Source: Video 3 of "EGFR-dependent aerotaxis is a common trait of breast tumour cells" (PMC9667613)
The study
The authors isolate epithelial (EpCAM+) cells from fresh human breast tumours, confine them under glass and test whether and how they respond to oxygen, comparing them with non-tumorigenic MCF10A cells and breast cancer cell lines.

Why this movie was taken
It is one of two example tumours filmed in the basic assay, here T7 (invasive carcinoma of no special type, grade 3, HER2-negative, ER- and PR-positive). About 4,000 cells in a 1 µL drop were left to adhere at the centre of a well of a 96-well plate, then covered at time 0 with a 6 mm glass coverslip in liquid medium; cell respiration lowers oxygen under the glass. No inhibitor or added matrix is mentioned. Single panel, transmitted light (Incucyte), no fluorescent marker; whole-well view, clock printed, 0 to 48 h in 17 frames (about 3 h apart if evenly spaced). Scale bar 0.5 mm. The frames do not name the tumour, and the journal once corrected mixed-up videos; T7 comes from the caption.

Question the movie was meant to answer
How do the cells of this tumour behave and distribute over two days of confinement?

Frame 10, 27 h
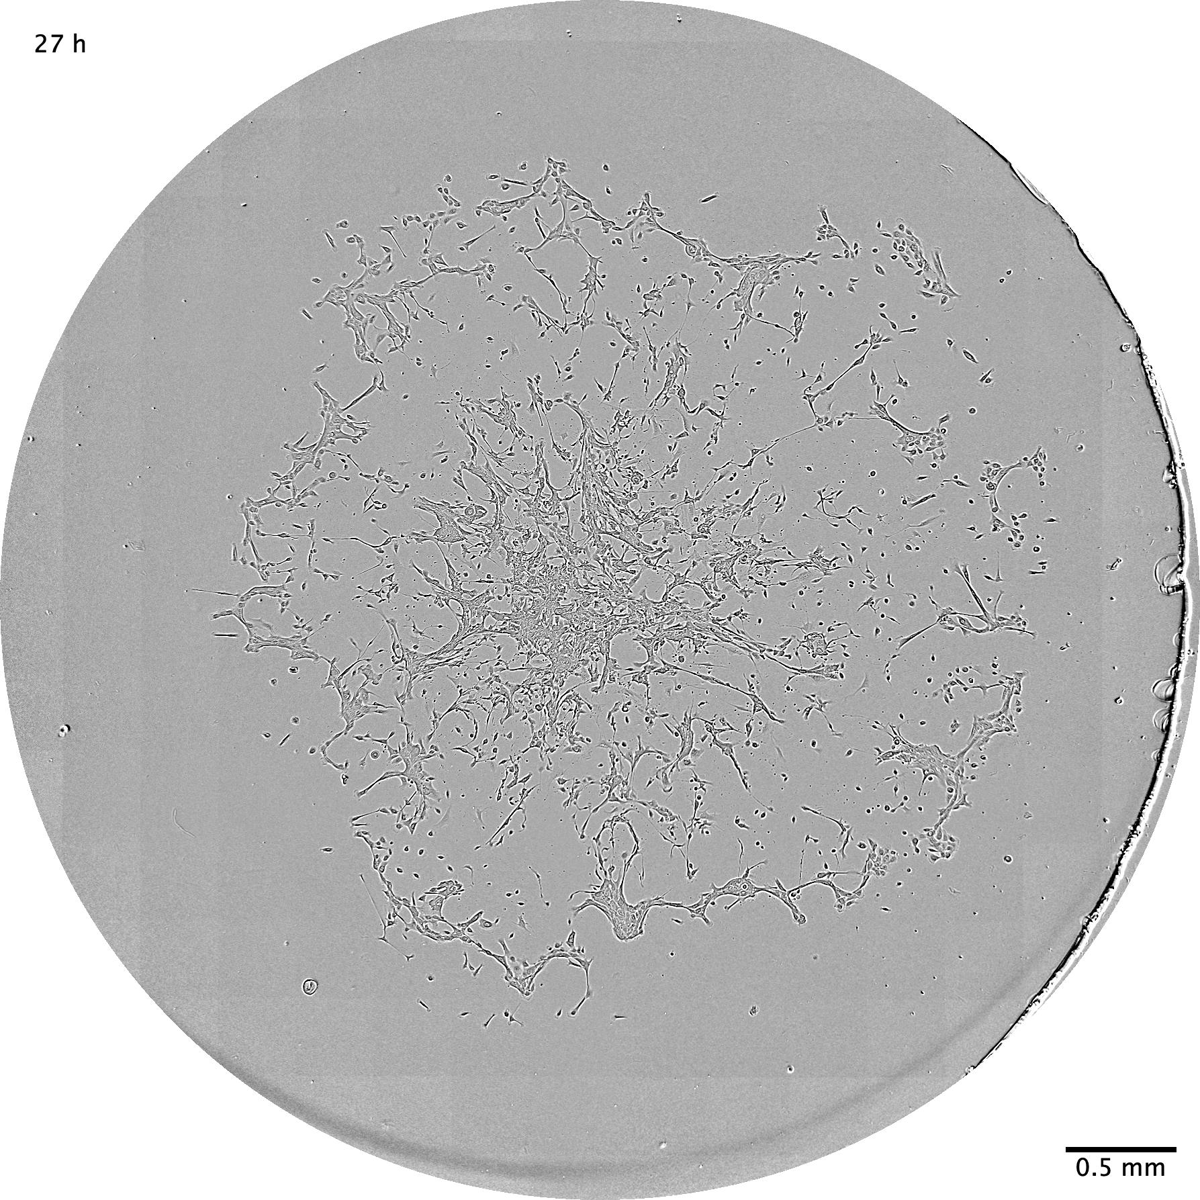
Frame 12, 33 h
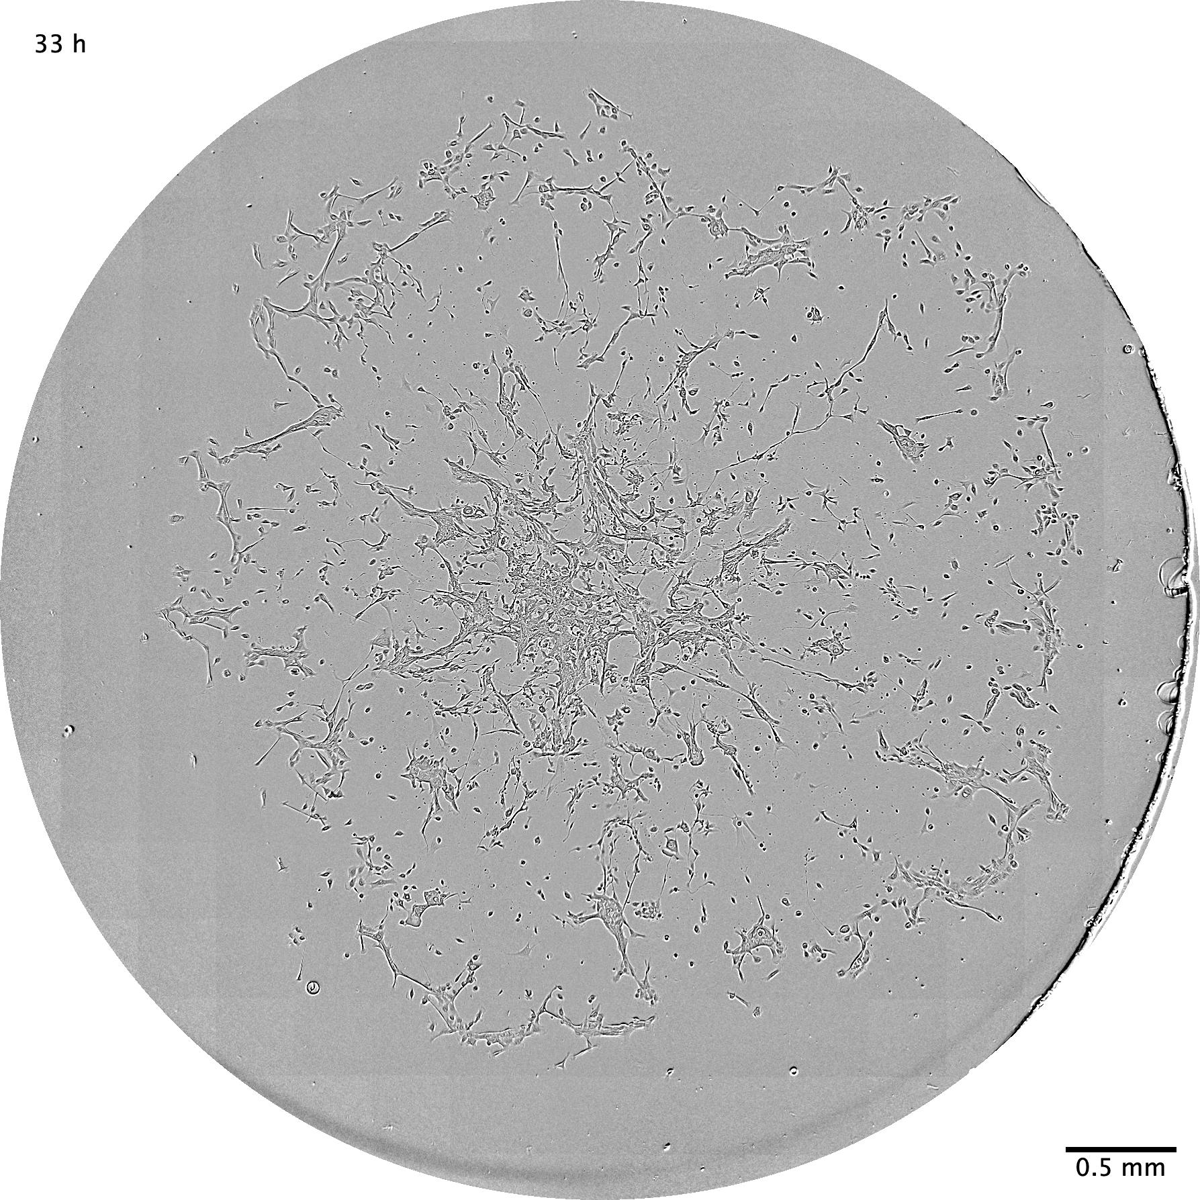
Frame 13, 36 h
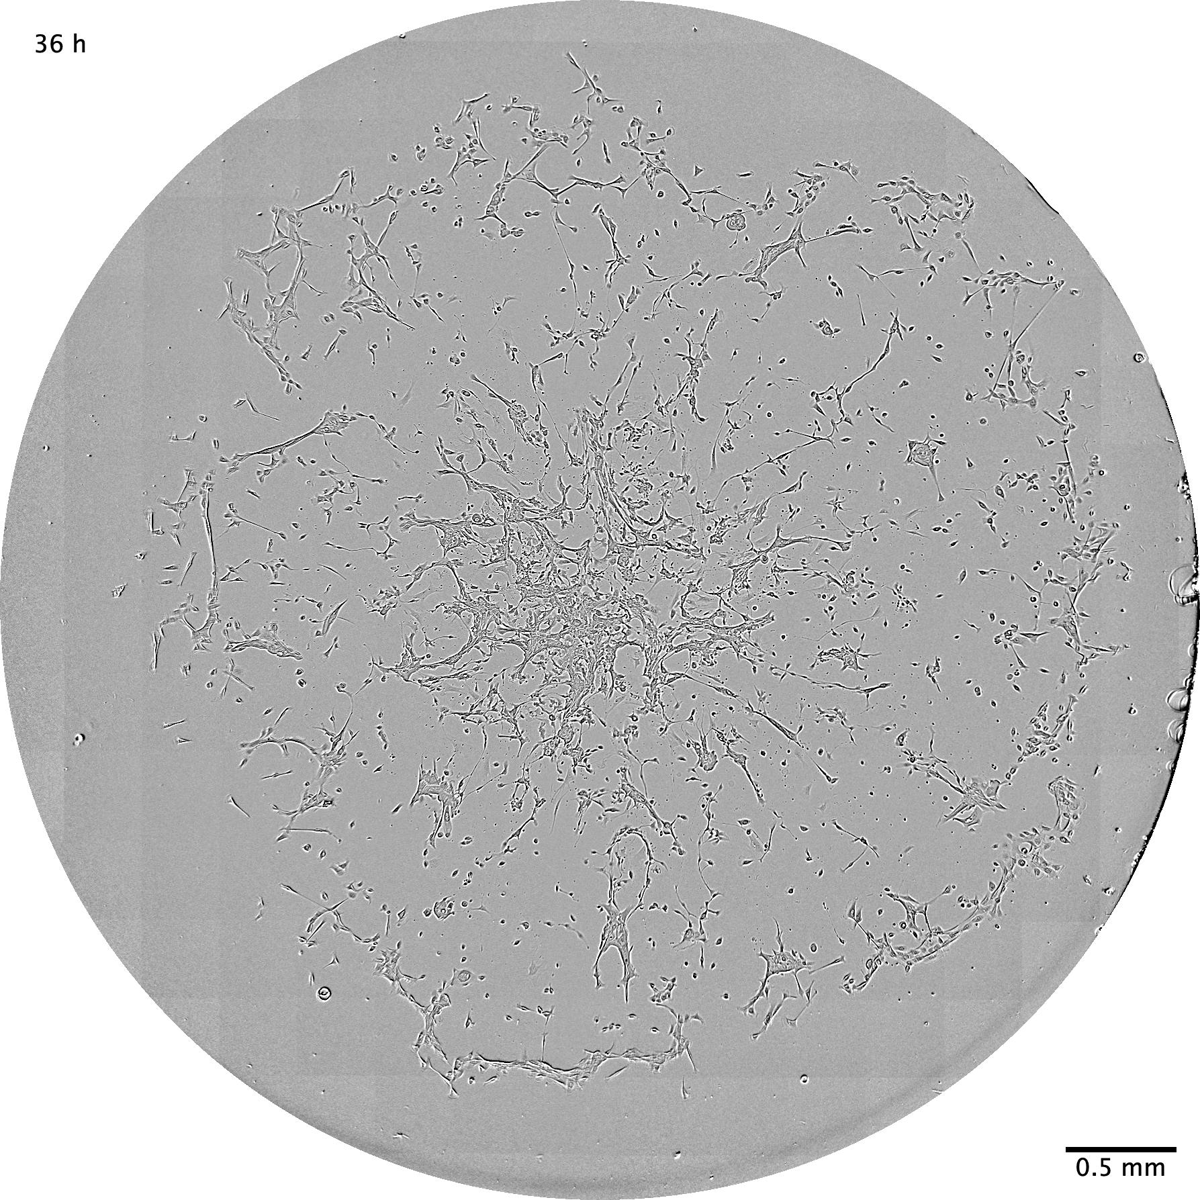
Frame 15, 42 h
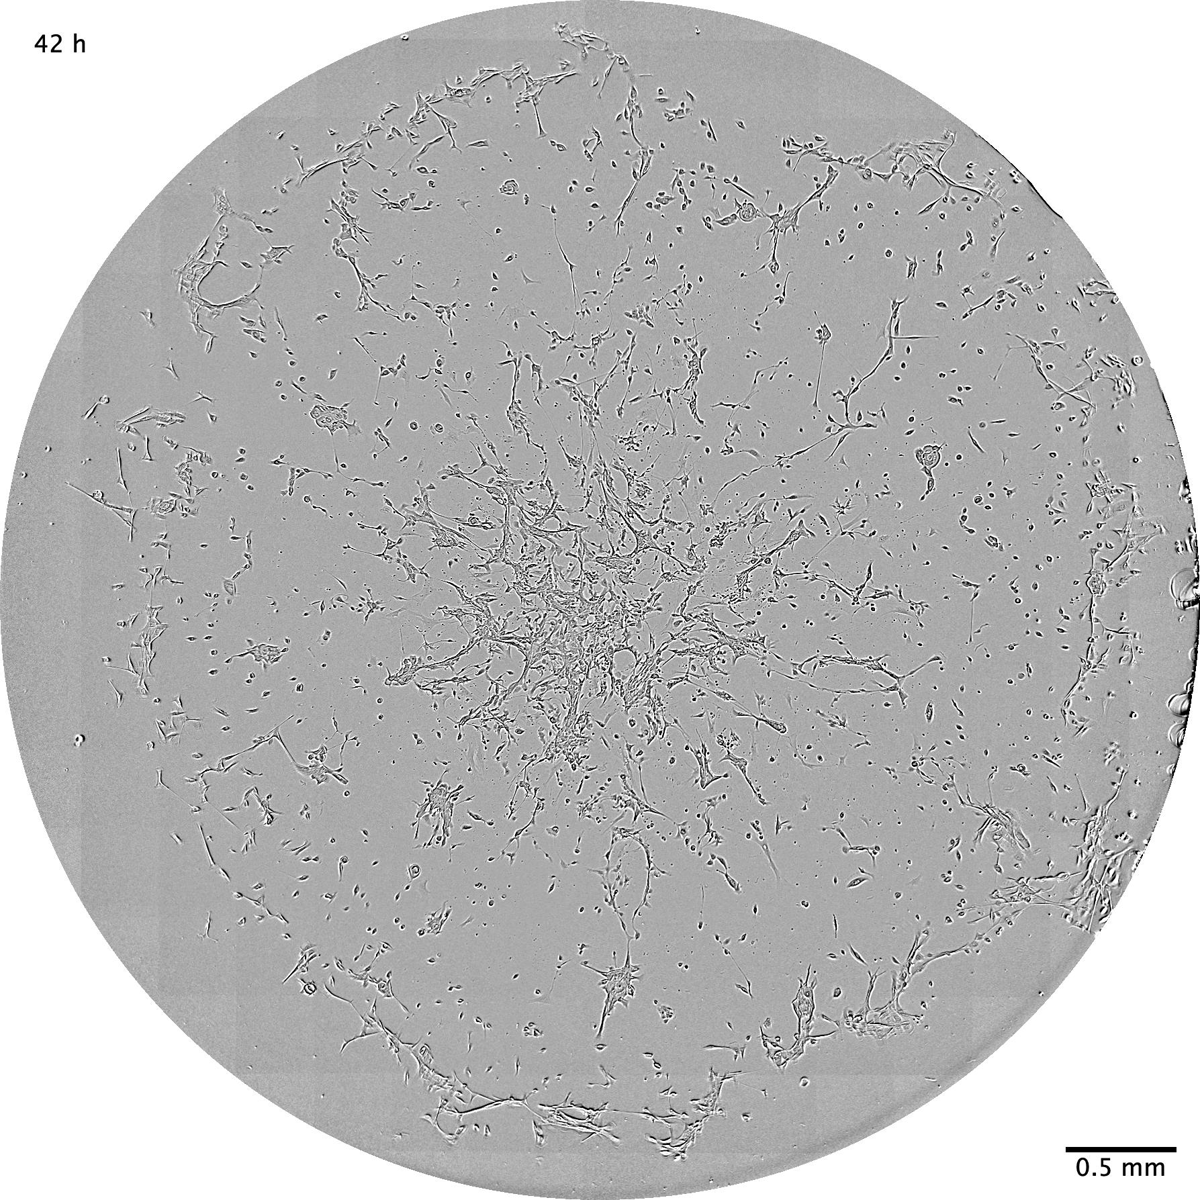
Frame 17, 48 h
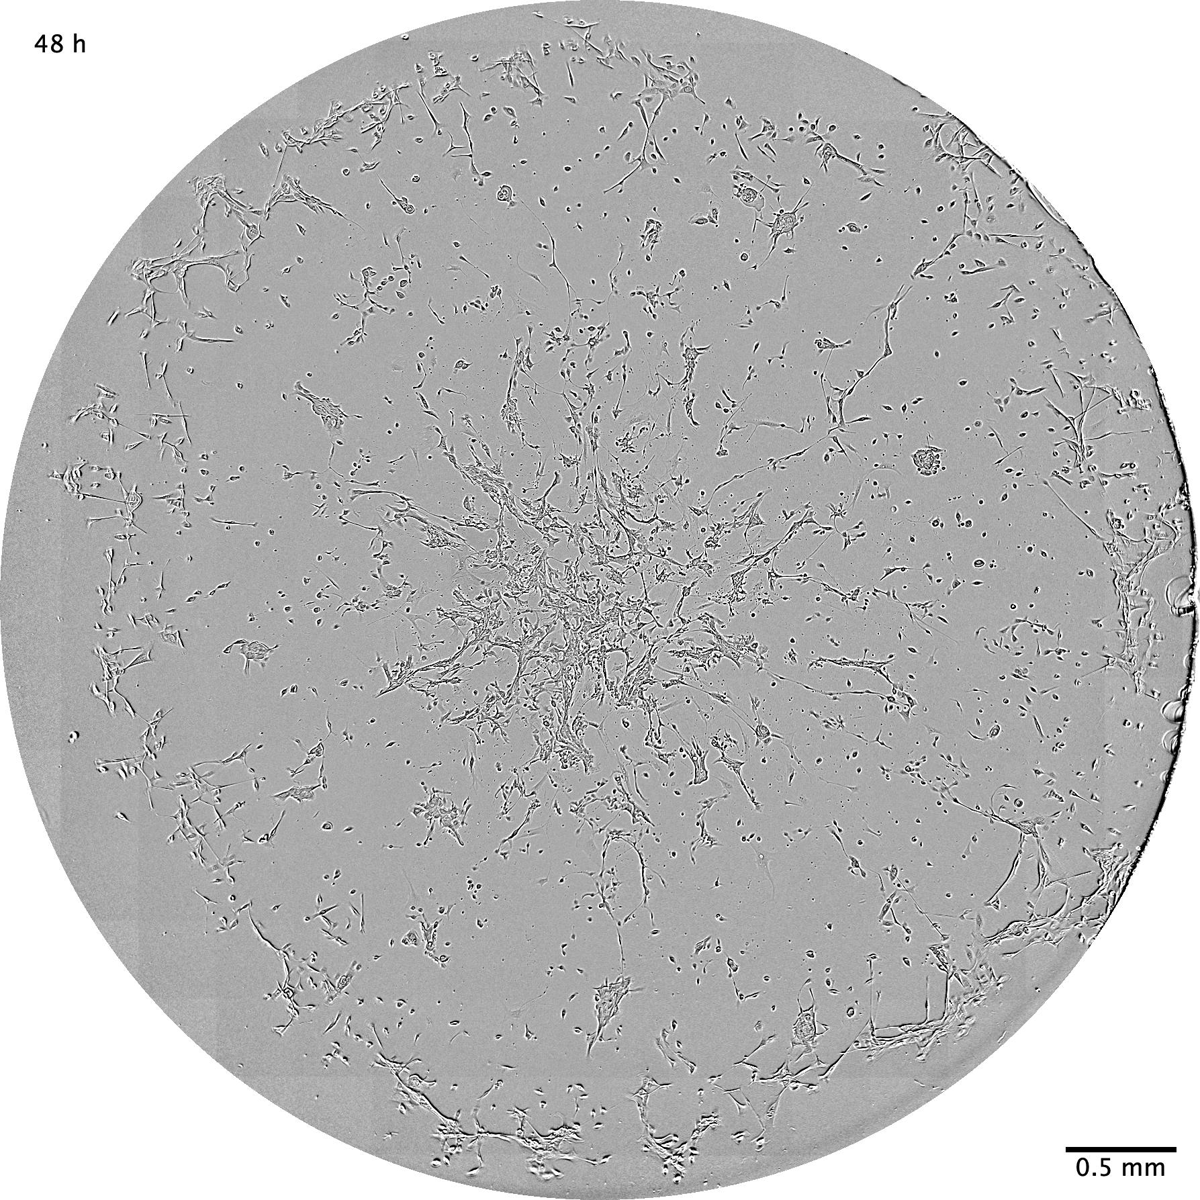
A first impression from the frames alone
Two stranded clusters take opposite fates: one rounds into a compact ball, the other stays fan-shaped and rejoins the front. Seen: at 36 h both are multicellular groups behind the front. The upper one changes from a spiky, spread shape to a compact round body by 48 h without net displacement. The lower one keeps a splayed shape, moves outward by roughly 0.2 to 0.3 mm and joins the front through long strands. The rounding cluster starts roughly 0.6 to 0.7 mm behind the front and the fan-shaped one about 0.4 mm (rough estimates). Inference: there may be a maximum distance behind the front beyond which cells lose the cue, or oxygen, and stop. Clone differences, local adhesion, aggregation of dying cells or chance could also explain one pair. The earlier notes mention each cluster but do not compare them as a possible distance-dependent fate switch.

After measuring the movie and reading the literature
Stranded tumour clumps: distance does not set rounding
Two clumps of tumour cells left behind a spreading front did behave differently, one balling up in place and one creeping on, but among all the detached clumps in this well round ones were as common near the front (3 of 19) as far from it (5 of 34), so the pair does not show a distance switch.

Cells of this tumour, trapped under glass, use up oxygen and a ring of them runs toward the rim. Pieces of the ring are left behind. The first reader compared two and suggested that a piece too far back loses its cue and rounds up. What is missing must come first: nothing here reports oxygen, viability or adhesion, there is no second T7 well, and the coverslip is never lifted, so no cause can be tested.

The pair is real. Clump A, 0.65 mm behind the front at 36 h, moves 0.05 mm in 12 h and becomes nearly circular (0.35 to 0.62). Clump B, 0.40 mm behind, stays splayed and moves 0.30 mm. Two corrections: A began as a spread piece near the front and contracted mostly before 36 h, and B kept pace but did not rejoin; its body is 0.33 mm behind at 48 h, with only thin strands to the band.

The rule does not hold. At 48 h, round detached clumps are 3 of 19 nearer than 0.5 mm and 5 of 34 farther. Among 12 clumps followed, 3 balled up: 1 of the 4 that lay at least 0.65 mm behind, 2 of the 8 nearer. The correlation is 0.17, but its range is wide (-0.50 to 0.77), so a weak effect could be missed. T5 gives 3/10 and 8/30, MCF10A 2/15 and 8/27; MCF10A leans the proposed way, T5 at 36 h significantly the other way.

Movement is less clear. Pooled drift falls from 15-19 to about 3 µm/h beyond 0.45 mm, also in the last 12 h (rho -0.45) but the same clump does not slow measurably as it falls back (r -0.03) and the trend goes when three clumps nearest the front are dropped. Slow clumps end up far back anyway.

The best reading is ordinary variation among shed pieces. That stranded cells lose direction is what the authors' captions say and what Dictyostelium and self-generated chemotaxis show. That cohesion or tethering sets shape is inference, and A's beaded surface may mean death. The figures showing T7 in this assay (Fig 1D, Sup Figs 3a, 4a, 6a) give images and radial profiles only; Figs 2-5 do not score clusters either. What remains new is a small description from one well: shape of stranded clumps varies and does not track distance.

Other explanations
1. Sharp distance switch for rounding: about 5%. For: A vs B. Against: E, J, D, L and the counts 3/19 vs 5/34. A weak distance effect on shape: about 15%, not excluded because samples are small.
2. Distance limits outward movement, not shape: about 35%. For: median drift 19, 15, 3.5, 3.3 µm/h at 0-0.25, 0.25-0.45, 0.45-0.65, >0.65 mm; pooled rho -0.37, p 0.0015, 70 steps of 11 clusters, steps not independent; cluster means rho -0.65, p 0.032; steps from 36 h rho -0.45, p 0.0025, 44 steps. Against: within-cluster r -0.03, one-sided p 0.40; without E, F, H rho -0.12, p 0.40; 36 h distance vs 36-48 h drift rho -0.48, p 0.13. G, 0.6 mm behind, moved 0.27 mm; J and K, 0.3-0.4 mm behind, hardly moved. Slow clusters fall behind by arithmetic.
3. A is dying or shedding: about 30%, compatible with the main explanation. For: shrinking and beaded surface at 45-48 h. Against: clusters as deep stay spread. Untested for lack of a viability marker.
4. Clone or cell-type difference: about 25%. For: primary culture, adjacent E and F differ in shape. Untestable here.
5. Stage shift, focus or stitching: about 1% (change runs over five frames).

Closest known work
Nearest opened: PMC9667613 (source), stranding and break-up into clusters outside the gradient, plus immobility of small clusters. Left as new: only the description that stranded clusters differ in shape and that this does not track distance in one well.
PMC8378850 (opened): Dictyostelium under a coverslip; radial bias exists only in the ring and a few tens of microns around it, cells behind are left in depleted oxygen. Same front logic; single amoebae, no cluster shape.
PMC4794234 (opened): self-generated chemotaxis; cells behind the wave are undirected, surplus cells are left behind. Different cue.
PMC6208388 (passages opened): original MCF10A assay, edge cells detach and migrate out; passages read do not mention rounding.
Abstract openings only, not opened: PMC11078555 (tension keeps breast cancer clusters compact), PMC7200163 (border cells round up and dissociate), PMC12442610 (wetting of breast cancer spheroids).

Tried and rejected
Phase correlation 36 vs 24-27 h: unusable. Rounding vs distance, 12 followed clusters: no trend. Same over all detached components in T7, T5 and MCF10A at three times each: 9 tests, the only significant one (T5, 36 h) in the opposite direction, uncorrected. Drift vs distance: pooled yes, within clusters no. Positive check: the shape score picks out A (0.62) and J (0.87) as round at 48 h, and displacement picks out B and H. Limits: followed clusters were picked by eye; E and F merge with neighbours and K was poorly segmented at 48 h; the automatic score is threshold-dependent, was scaled for MCF10A contrast, and its components were not checked one by one; hand-read positions err by about 5 px (about 23 µm, 8 µm/h per step); the 48 h front fit on the right is limited by the image rim. My earlier statement that MCF10A pieces do not ball up rested on four crops and is withdrawn.

